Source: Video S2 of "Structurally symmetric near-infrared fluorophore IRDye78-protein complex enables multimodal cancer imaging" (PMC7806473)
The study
The authors make a near-infrared dye, IRDye78, attach it covalently to the small milk protein alpha-lactalbumin (α-LA) together with the chelator DFO, and test this agent for imaging in living mice, including how it distributes in and leaves the body.

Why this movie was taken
It is one of two movies following the agent (IRDye78-α-LA-DFO) in real time after intravenous injection. The method is multispectral optoacoustic tomography (MSOT): laser pulses (680-900 nm) make absorbers emit ultrasound, which is reconstructed as a cross-section of the anaesthetised mouse. It is one panel, probably a slice at kidney level in a healthy J:NU (athymic nude) mouse; the level is inferred, as the caption does not state it. Grey ('Background' scale) is anatomy, a single-wavelength 680 nm image. Green is most likely the spectrally unmixed signal of the agent; its scale label is not visible. Frame interval, total time and scale bar are not given.

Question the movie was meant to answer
Where in this slice does the agent's signal appear after injection, when, and how does it change over time?

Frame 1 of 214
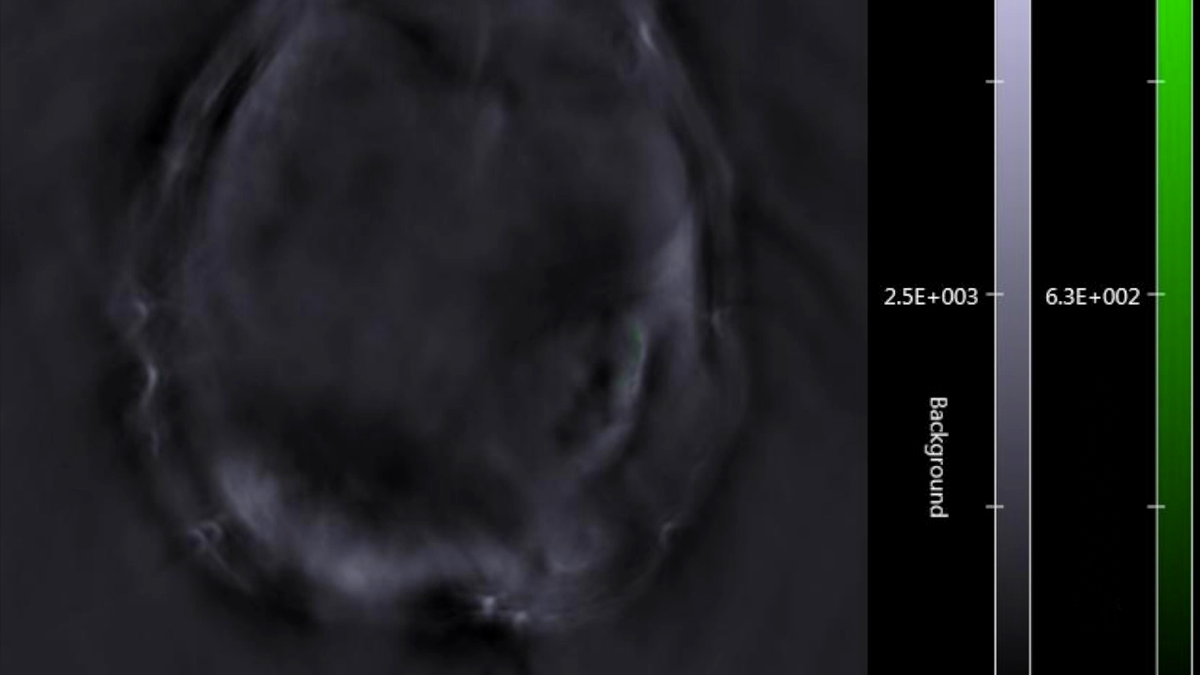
The mouse's blood is about to carry, or is only just starting to carry, the injected agent through this slice of the trunk, and its tissues still hold almost none that can be detected. In the 680 nm anatomy image, haemoglobin, especially deoxygenated, probably supplies most of the contrast, so blood-rich tissue and superficial vessels stand out along the body wall and flank while the deep interior stays dim, partly because light fades with depth.

If this is kidney level, the curved, blood-rich band around a darker area on one flank could be the outer part of a kidney, although spleen is also possible. Kidneys receive roughly a fifth of cardiac output, so a blood-borne agent should reach them within seconds. α-LA is only about 14 kDa, small enough for glomerular filtration. Proximal tubule cells in the cortex normally recover such proteins by megalin/cubilin-mediated endocytosis, while whatever escapes flows on to the renal pelvis. The movie can therefore test whether the conjugate follows this route or, perhaps through plasma-protein binding, stays in blood or goes to the liver.

For now only a trace of unmixed signal lies along that band. It could be the first agent arriving, or residual haemoglobin misassigned by unmixing; one frame cannot separate these.

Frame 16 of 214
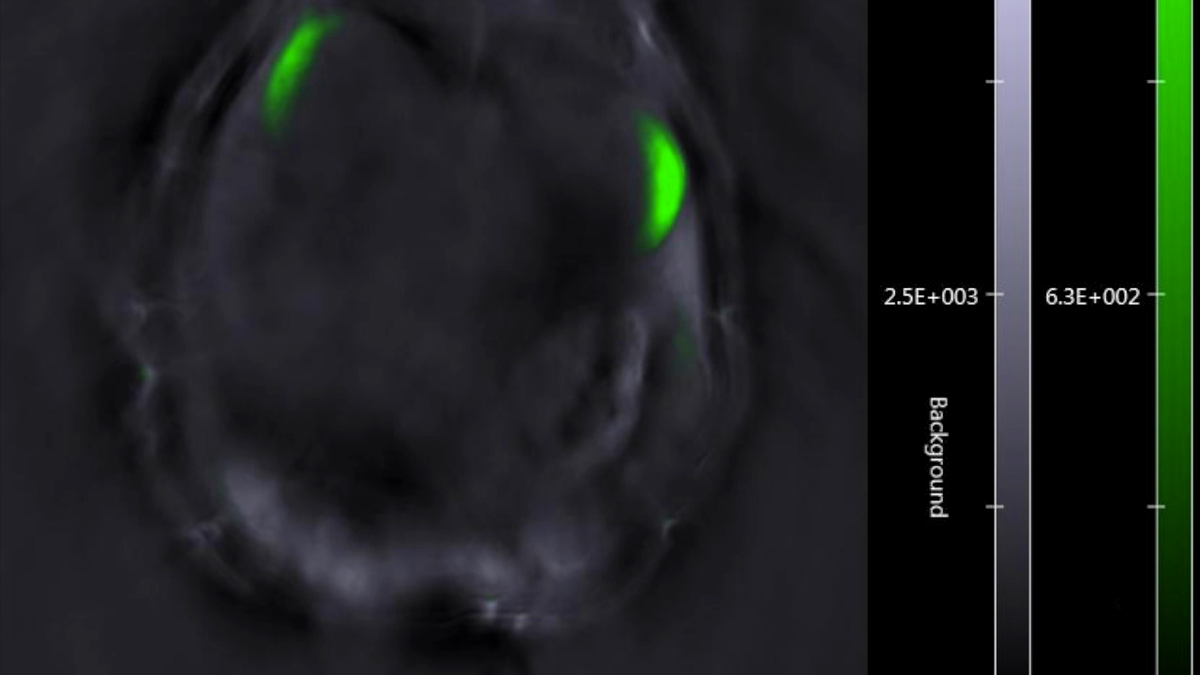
The agent has now reached this slice and is building up in two organs on opposite sides of the trunk, most likely the kidneys. Two crescents of unmixed signal, absent early in the interval, appear just inside the body wall in the same acquisition (from frame 12) and about equally faint. By the next acquisition both are brighter, the one beside the blood-rich band far more so. Simultaneous, paired onset fits delivery through both renal arteries. The outward-facing crescents suggest cortex, where glomeruli filter blood and proximal tubules could begin recovering the protein, although light loss with depth would also favour the outer rim. Filling with labelled blood, filtration and tubular uptake cannot yet be told apart. Superficial liver or spleen is less likely given the pairing, but not excluded.

The curved band I suggested as kidney cortex now looks wrong: its signal flared briefly, then vanished as the crescents rose, so that was probably unmixing error in a blood-rich structure such as spleen or bowel. A weak patch appears in the flank beside the brighter kidney just after the crescents do. It could be agent in blood or flank tissue. No broad signal marks liver or large vessels, though deep signal may be missed.

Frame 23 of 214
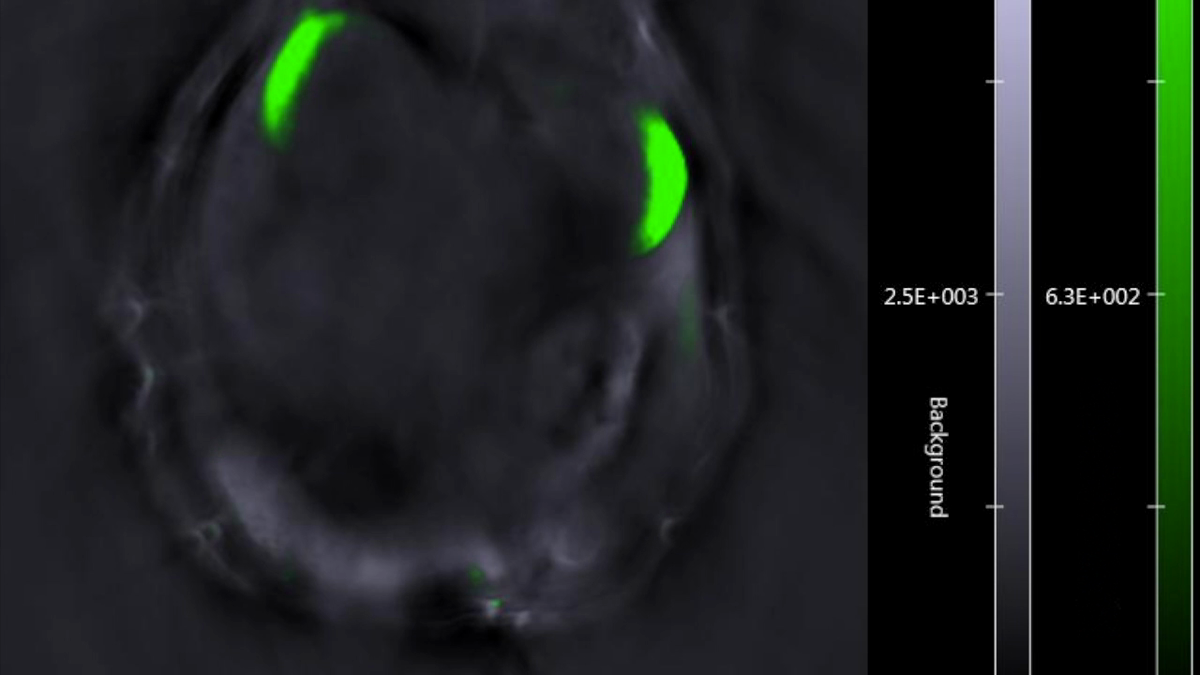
Both probable kidneys keep taking up agent, and the one that lagged is catching up: its crescent goes from partial to near-full brightness, mostly in the first half of the interval, while the other fills out to a uniformly bright crescent. The later apparent slowing cannot be read as a plateau, because both crescents now reach the top of the display scale. Neither shows a fall after first passage, which favours build-up by filtration and tubular uptake over a brief bolus of labelled blood, although without a time scale, blood still rich in agent could contribute.

Most signal stays in the outer rim, as expected if proximal tubule cells in the cortex are capturing the protein. A barely visible focus now emerges deeper, toward the midline from the brighter kidney. Its delay after the rim suits filtrate reaching the renal pelvis. In the companion movie at what looks like bladder level, probably from the same scan, strong signal first fills part of the bladder at the equivalent acquisition (frame 23), so some dye has probably already passed into urine. The patch along the flank beside the brighter kidney lengthens slightly; it could be agent in blood or unmixing error. The specks near the opposite body wall merely flicker.

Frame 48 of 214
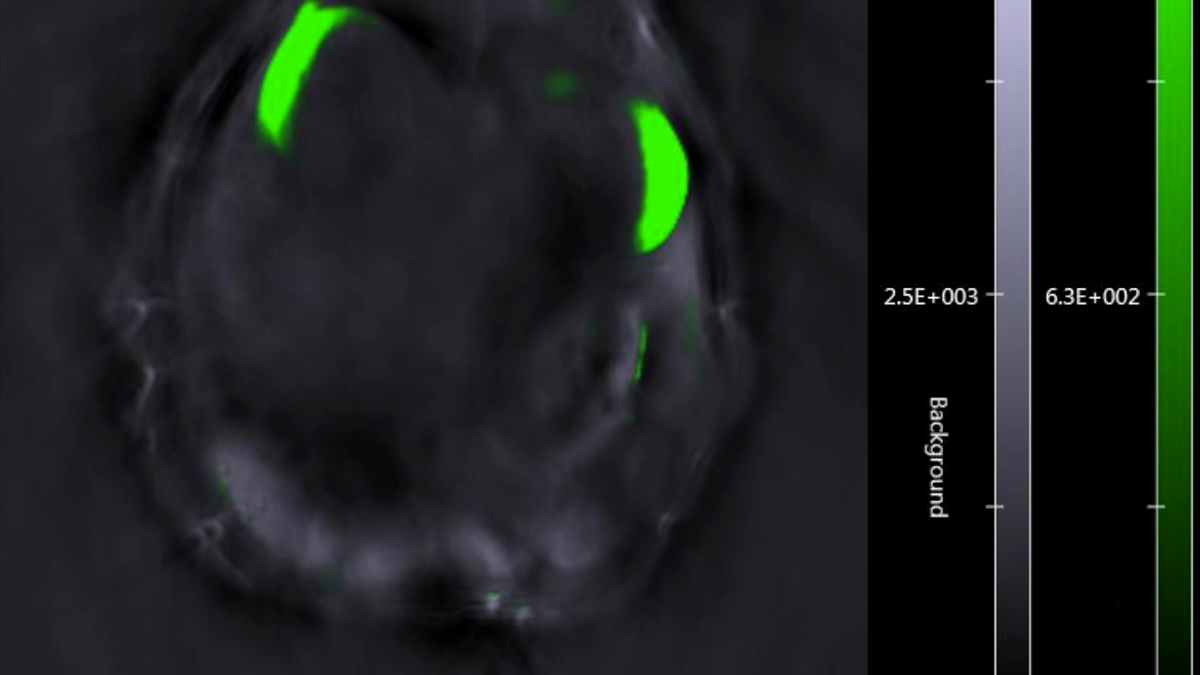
Both probable kidneys still hold the agent and are gaining more, slowly. Their crescents stay at the top of the display scale while their tips and inner margins fill in gradually, so more of the rim now carries strong signal. Because the scale is saturated, the true rate is hidden. The lack of washout strengthens the case for retention, probably by proximal tubule cells endocytosing filtered protein, over a passing bolus of labelled blood. Other filtered proteins of this size behave that way: FABP4 (14-15 kDa) collects in mouse proximal tubule cells within ten minutes of injection (PMC6219568).

The focus toward the midline from one kidney, barely traceable before, strengthens severalfold and persists. Renal pelvis or ureter now seems likelier than a vessel: in other optoacoustic work a filtered dye marks cortex first and pelvis later (PMC3266258), and the companion bladder-level movie shows the bladder filling with signal over these same frames. A vessel near the spine or a reconstruction artefact still fits this slice alone.

The flank patch wavers but is about as strong at the end as at the start. It appeared with the crescents and has stayed in one place, so agent in blood or flank tissue remains possible. The thin line on the blood-rich band appears only now, as the neighbouring tissue shifts, perhaps with breathing or gut movement, so motion-related unmixing error is likelier than agent arriving.

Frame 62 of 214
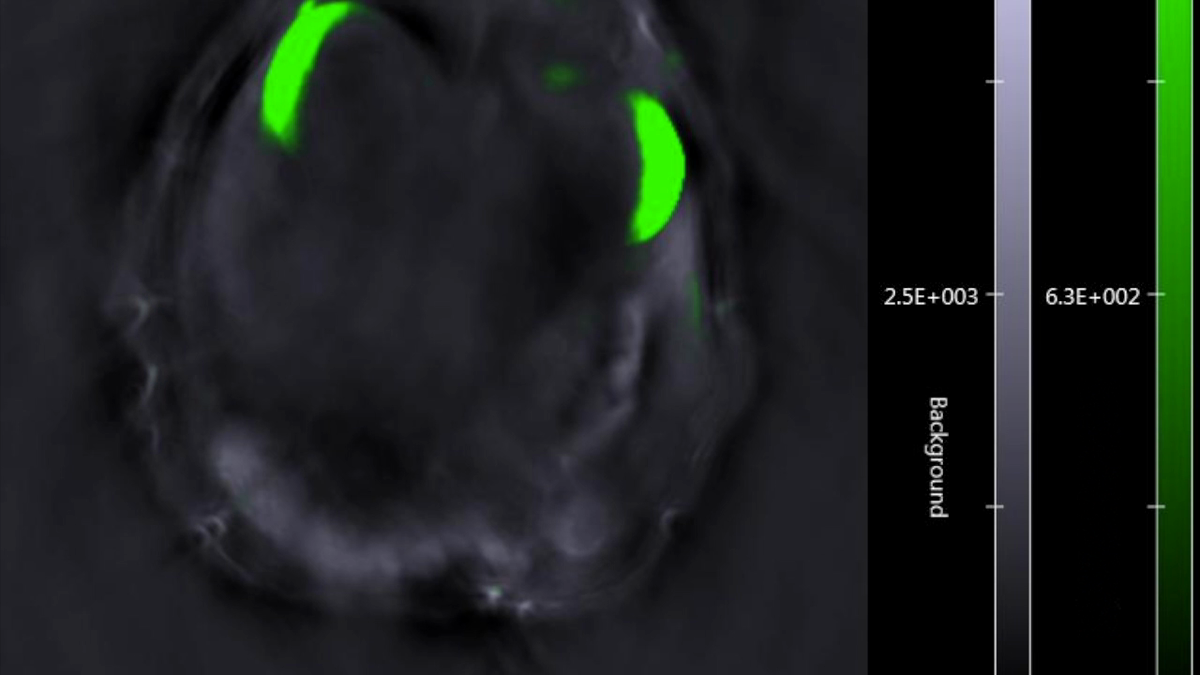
Both probable kidneys are holding the agent and still gaining a little. Their crescents stay at the top of the display scale, and the strongly labelled area of each is roughly 8-9% larger by the end, a much slower rise than before. In the kidney beside the band, part of that step comes as the organ shifts, so position may contribute. Saturation hides the true rate, but continued gain without washout fits protein captured by proximal tubule cells, though agent in blood or tubular fluid may contribute.

The faint focus toward the midline persists and brightens slightly. Late in the interval it and the nearer kidney shift together while the body wall stays almost still, probably with breathing. That slightly favours a mobile structure such as renal pelvis or ureter over a vessel fixed near the spine, but an artefact of the bright kidney could move with it too.

The thin line on the blood-rich band vanishes after that one acquisition and does not return, supporting unmixing error. The flank patch varies in strength but stays in place, and no sustained signal appears over liver or gut.

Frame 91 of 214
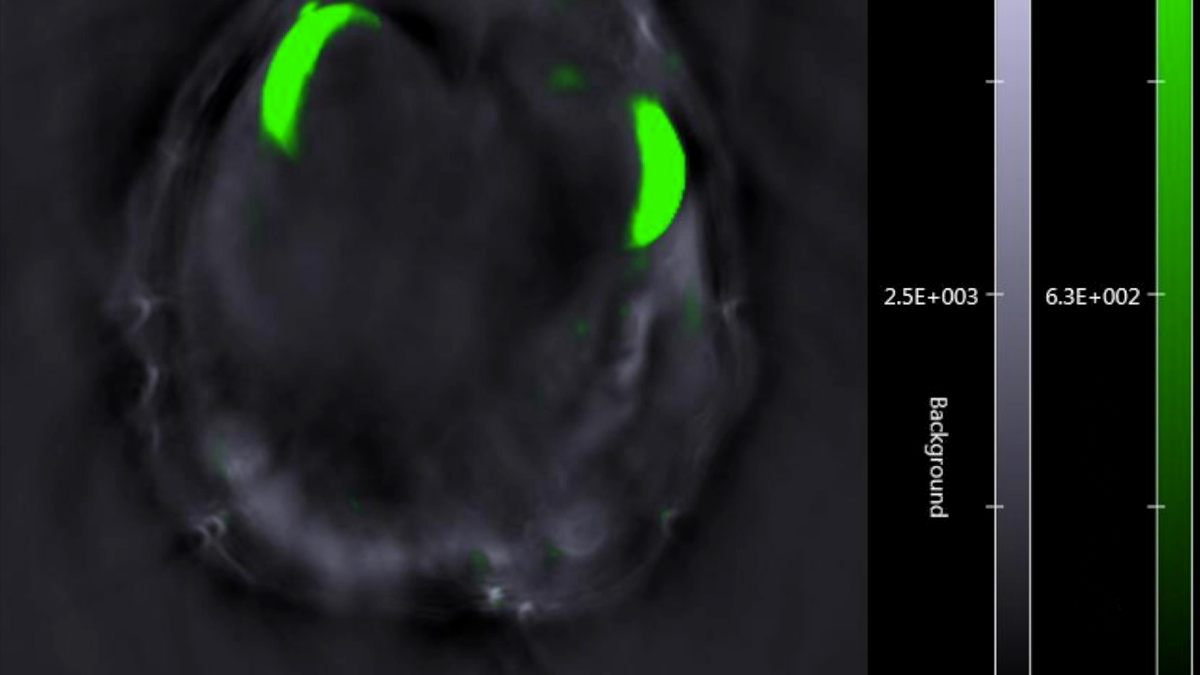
Both probable kidneys go on holding the agent with no washout, and one still visibly gains. The strongly labelled area of the kidney opposite the band grows by about 9%, mainly as its tip toward the spine lengthens, while the other ends almost unchanged. Both shift slightly away from the back while the body wall stays put, and the back of the growing kidney is cut off by the edge of the picture, so breathing could reveal more of it. Its area is also larger at matched positions, so continued filling probably contributes. This fits filtered protein held in proximal tubule cells, but saturation would hide a modest loss.

The focus toward the midline persists at much the same strength. In the companion bladder-level movie the bladder signal keeps enlarging, so urine could be moving dye through a pelvis whose own content looks steady.

From about the middle of the interval, weak specks appear around the blood-rich band and later near the belly wall, but they change place and strength as the grey tissue there changes shape. Gut movement disturbing the unmixing is likelier than delivery of agent to bowel, though one speck beside the band lasts long enough to follow. A faint patch also appears just beyond the tip of the nearer kidney. The flank patch fluctuates but is still present at the end.

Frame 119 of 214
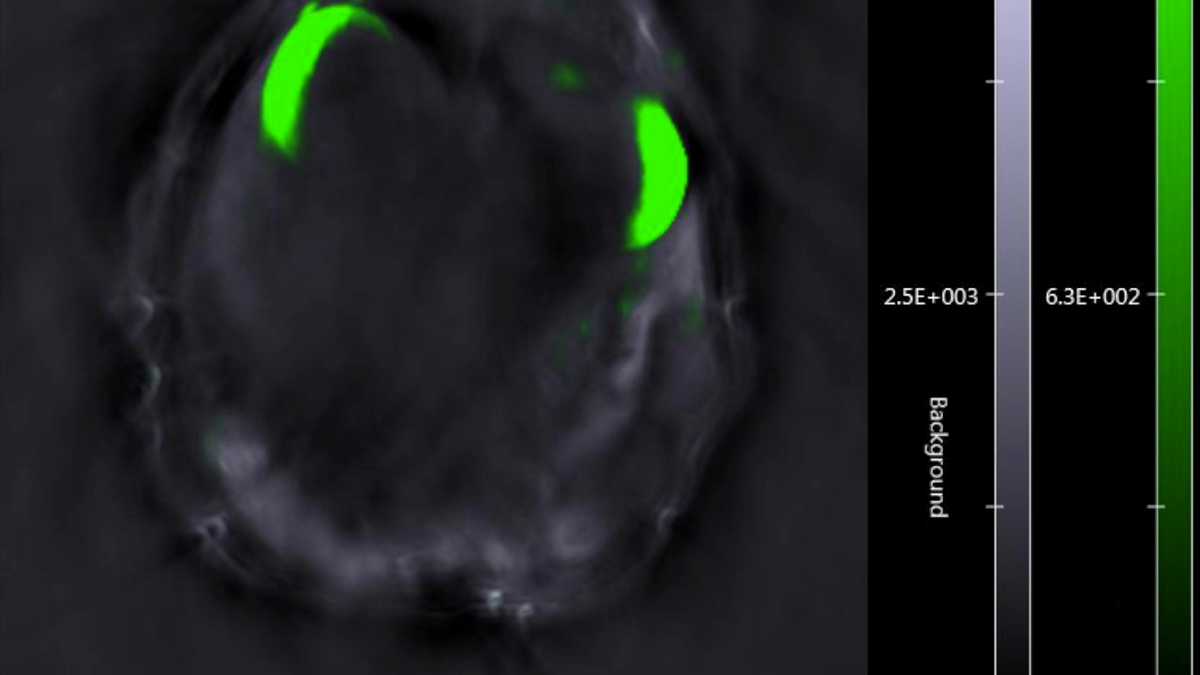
Both probable kidneys continue to retain the agent, with no visible washout. Their crescents stay at the top of the display scale and nearly fixed in outline, gaining only about 2% in strongly labelled area, no more than breathing-related shifts could give. A steady state fits filtered protein held in proximal tubule cells, though saturation would also hide slow gain balanced against loss. The focus toward the midline brightens modestly in mid-interval and settles back without travelling. The bladder signal in the companion movie changes little meanwhile, so urine flow is not visible as a moving bolus in this slice.

The flank patch, fairly constant until now, begins to drop out in some acquisitions and return in others. If it is agent in blood or flank tissue, it is now near the detection limit.

Along the blood-rich band, a bright streak flashes up late, for one acquisition, and is gone in the next; weak specks then remain between the band and the nearer kidney. Agent entering tissue should not vanish so fast, so motion of bowel or spleen upsetting the unmixing is likelier. Specks at the belly wall flare in mid-interval on two bright superficial spots and fade, as expected for the same error. The weak speck beside the band keeps recurring but does not build up, so it offers little evidence of gut or biliary delivery.

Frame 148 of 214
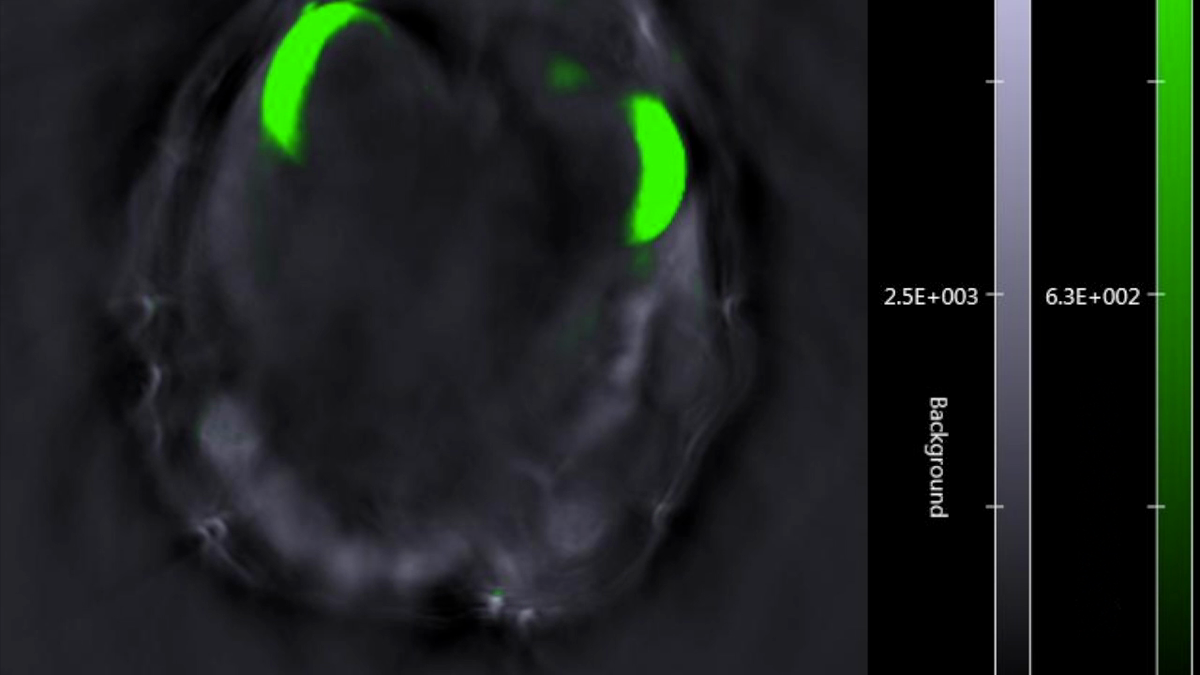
Both probable kidneys go on holding the agent and gain a little more. The strongly labelled area rises about 6% in one and 8% in the kidney beside the blood-rich band, while the crescents keep their shape. That second kidney moves slightly back toward the spine, probably with breathing or posture, so part of its change may be position. Slow gain with no loss still fits endocytosed protein in proximal tubules. The focus toward the midline fluctuates, dipping twice, but is somewhat brighter by the end, without extending. The bladder signal in the companion movie also enlarges over these frames, so a pelvis receiving labelled urine is compatible, though not shown here.

The flank patch, present since the kidneys first filled, fades out early and stays gone. Agent clearing from blood or flank tissue while the kidneys keep theirs would look like this, although weakened unmixing could too.

The blood-rich tissue inside the belly wall changes its lumpy outline gradually, as bowel loops would when peristalsis pushes contents along. No agent signal builds up there. Weak patches along it and at a bright spot in the belly wall, perhaps a superficial vessel, come and go. The specks beside the band fade early, leaving only a faint trace, which further weakens the case for delivery to gut.

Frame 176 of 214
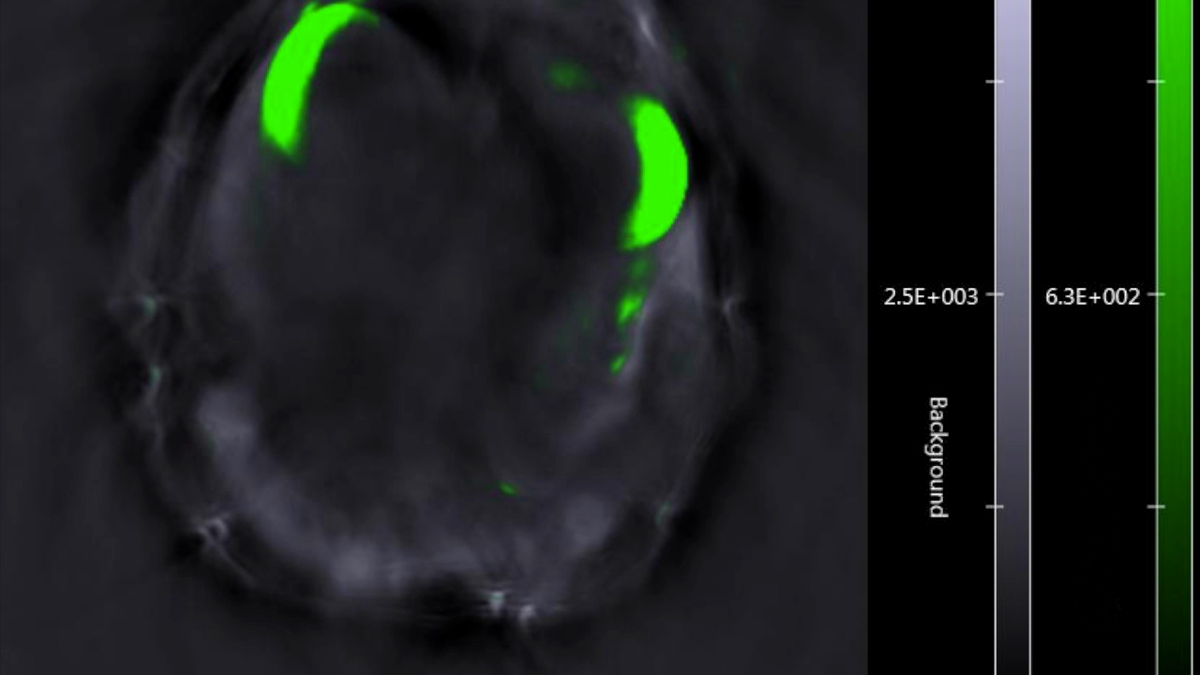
Both probable kidneys still retain the agent, with no visible loss and now no clear gain. Their crescents stay saturated and similar in shape and area, and the one beside the blood-rich band shifts only slightly, as it has before with breathing or posture. Continued holding fits filtered protein in proximal tubule cells, though saturation still hides slow gain or loss. The focus toward the midline fluctuates without a trend. Signal in the companion bladder movie meanwhile continues to rise, so the steadiness of the focus does not mean that excretion has stopped.

The new specks beside the band are probably not agent reaching bowel or spleen. Streaks flash along the band's outer edge in several separate acquisitions, each gone in the next, then specks appear along its inner edge as the band shifts and fades. Switching edges suggests tissue moving between the laser wavelengths, which would upset unmixing, whereas agent entering a wall or vessel should stay and build up. The fainter patch between the band and the kidney tip is steadier, so it could be weakly labelled kidney edge or an artefact of it. The rounded loop near the belly wall changes subtly without accumulating agent, consistent with moving bowel.

